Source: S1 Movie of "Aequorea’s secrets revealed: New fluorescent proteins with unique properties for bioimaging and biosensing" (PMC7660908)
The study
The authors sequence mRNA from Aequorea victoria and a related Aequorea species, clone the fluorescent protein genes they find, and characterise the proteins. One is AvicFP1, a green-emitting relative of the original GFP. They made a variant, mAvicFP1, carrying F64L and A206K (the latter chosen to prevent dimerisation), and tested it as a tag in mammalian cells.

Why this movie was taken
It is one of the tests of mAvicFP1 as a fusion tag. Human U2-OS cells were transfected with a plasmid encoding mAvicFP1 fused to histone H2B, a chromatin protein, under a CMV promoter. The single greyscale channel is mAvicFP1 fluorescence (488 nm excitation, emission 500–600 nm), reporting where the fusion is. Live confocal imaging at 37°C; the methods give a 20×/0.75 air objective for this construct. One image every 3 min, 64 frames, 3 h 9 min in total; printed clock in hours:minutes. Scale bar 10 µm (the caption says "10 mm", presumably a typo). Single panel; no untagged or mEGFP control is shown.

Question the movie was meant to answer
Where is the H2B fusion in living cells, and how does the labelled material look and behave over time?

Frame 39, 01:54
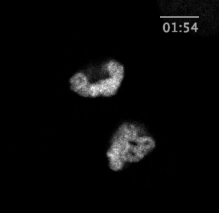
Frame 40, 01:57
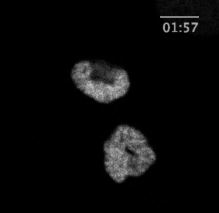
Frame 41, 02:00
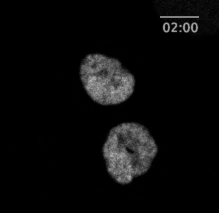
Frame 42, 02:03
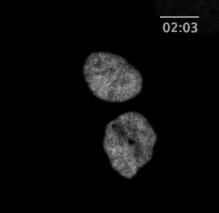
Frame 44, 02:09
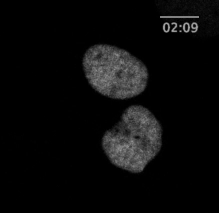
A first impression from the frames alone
A near-cytoplasm-dark hole survives telophase and lasts at least 75 min: a possible channel through the nucleus. Seen: a slit lies inside the telophase mass at 01:54. It shrinks to about 1-1.5 µm by 02:03 and stays as a dark spot beside the bend through growth, folding and refocusing to 03:09. It is darkest when first seen, when nucleoli would normally be small or absent. Established: telophase chromosome sets are often curved around the pole, and ring-shaped nuclei occur in some cultured cells. Inference: the sister may have sealed its envelope around a cytoplasmic core, such as centrosomal microtubules, giving a doughnut-like nucleus or a deep infolding. A nucleolus that took over the same place later would look similar.

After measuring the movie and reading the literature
A dark gap outlasts division in one nucleus
In the one cell division filmed, one of the two new nuclei keeps a small, very dark, chromatin-free gap for about an hour while the hollow in its sister fills within minutes; the gap lies on a dim groove across the nucleus, so it is most likely a fold or pocket left when the nucleus re-formed, a kind of defect already known.

First, what cannot be tested: there is no z-stack, membrane, microtubule, cytoplasm or nucleolar label, the other movie shows only actin, and the count is one daughter of two in one division. Whether the hole pierces the nucleus, what fills it and what caused it are open.

When a human cell finishes dividing, each curved chromosome set must close into a smooth nucleus. Here the sisters differ. The upper one is an open cup whose hollow reads 0.12-0.20 of its nuclear median at 01:45-01:57 and 0.47 by 02:00. The lower one, edge-on until 01:51, shows a slit at 01:54 with signal of 0.10-0.19 of its neighbourhood until 02:03.

The slit is real. It shrinks to about 1 um and travels with the nucleus. From 02:06 to 02:54 its depth is 0.16-0.38; the lowest of 457 interior minima in the sister is 0.41, and of 1,023 in the mother 0.37 (1st percentile 0.47). It is the darkest point of its nucleus in 16 of those 17 frames. From 02:57 it is 0.47-0.58, no darker than the sister's ordinary spot. So the distinctly dark phase lasts about 60 min, not 75, and takeover by a nucleolus at the end remains possible.

The surroundings give a clue. In 6 of 6 frames 41-46 a dim band crosses the nucleus through the hole; in those frames no random point in the sister (150 per frame) has as dim a diameter. The band carries other dark spots and reaches a notch in the rim. Later the dim sector is on the other side, where the bend forms, and the hole re-darkens to 0.16. Against this, the band is not distinctive at 01:57, 02:18, 02:24 or 02:33. The best reading, inferred, is a deep fold or pocket left by incomplete closure (about 60%). A blur simulation suggests an early gap about 3 um or more deep, but rests on assumed optics. A true channel is possible (about 22%).

The paper says only that H2B showed expected localisation and dynamics. Its Fig 4 has a line across one nucleus and a cleft nucleus; Fig Y plots division intervals. The nearest known result is doughnut nuclei arising at telophase after TPX2 excess; toroidal nuclei are counted in U2OS, and channels from incomplete envelope reassembly have been proposed. What is left as new is one live example with a sister control and a lifetime.

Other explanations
Through-channel / small toroidal nucleus (about 22%). For: enclosed on all sides in plane from frame 40, very dark at first, lasts an hour; toroidal nuclei are known in U2OS; the groove evidence is weak at frame 40. Against: lies on a band reaching the rim in 6 of 6 frames 41-46, loses contrast, ends like an ordinary spot; piercing not shown.

Pocket that closes and is replaced by a nucleolus or ordinary chromatin-poor spot (about 12%). For: 0.47-0.58 from 02:57, like the sister's spot; depth already weak (0.32-0.37) at several earlier frames. Against: position is continuous and it re-darkens to 0.16 at 02:30. Cannot be excluded for the last 12-15 min.

Nucleolus from the start (about 3%). For: round and about 1 um later. Against: slit-shaped and darkest at 01:54-02:03, when nucleoli are normally small; below every one of 457 sister minima through 02:54.

Trapped vesicle, organelle or other chromatin-excluding body (about 2%). No data for or against.

Imaging artefact (below 1%). Against: moves with the nucleus, absent from the sister, outside the control distribution. Small focus changes may add to the depth variation.

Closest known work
Nearest: PMC7072206 (opened, passages). TPX2 excess in RPE-1: decondensing telophase chromosomes form doughnuts around astral microtubules, shown by SiR-DNA time lapse, and persist as doughnut nuclei in post-mitotic cells, often with the centrosome in the hole. Same: chromatin-free hole arising at telophase and carried into interphase. Differs: induced by TPX2, microtubules shown; here one division with no TPX2 change, no microtubule label, and a hole that fades.

PMC10822581 (opened, passages): toroidal nuclei, with a void holding cytosolic components, counted in fixed U2OS and HeLa. Same cell line. Differs: fixed, single time.

PMC9243388 (opened, passages), review: credits Fricker et al. 1997 with the idea that intranuclear channels are infoldings left unresolved at envelope reassembly; some tubules cross the whole nucleus; channels can also form in interphase. Same as the preferred explanation.

PMC4350100 (opened, passages): YB-1 knockdown gives lobulated nuclei through misplaced microtubules at telophase. Differs: knockdown, no hole described in what I read.

PMC8414588 (opened, one passage): toroidal nuclei after lysosomal dysfunction.

Almacellas 2021, Verstraeten 2011 and Fricker 1997 known only as cited there, not opened. What is left as new: one live example with its sister as control and a measured lifetime of the dark phase.

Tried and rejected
Noise or ordinary chromatin-poor spot: rejected for 01:54-02:54, not for 02:57-03:09. Gross focus change behind the re-darkening: not supported. Repeated frames: none. Shallow dimple: disfavoured only under an assumed blur. Band through the hole as chance: tested against random points; supported in frames 41-46 against the sister, not at frames 40, 47, 49 and 52 against the same nucleus. Second movie: no chromatin label. Two script errors were redone in checks. The metaphase plate is 65-68 px, 16.5-17.5 um by the printed bar, rather long, so sizes in um may be overstated. 'At least 75 min' was cut to about 60 min for the distinctly dark phase.

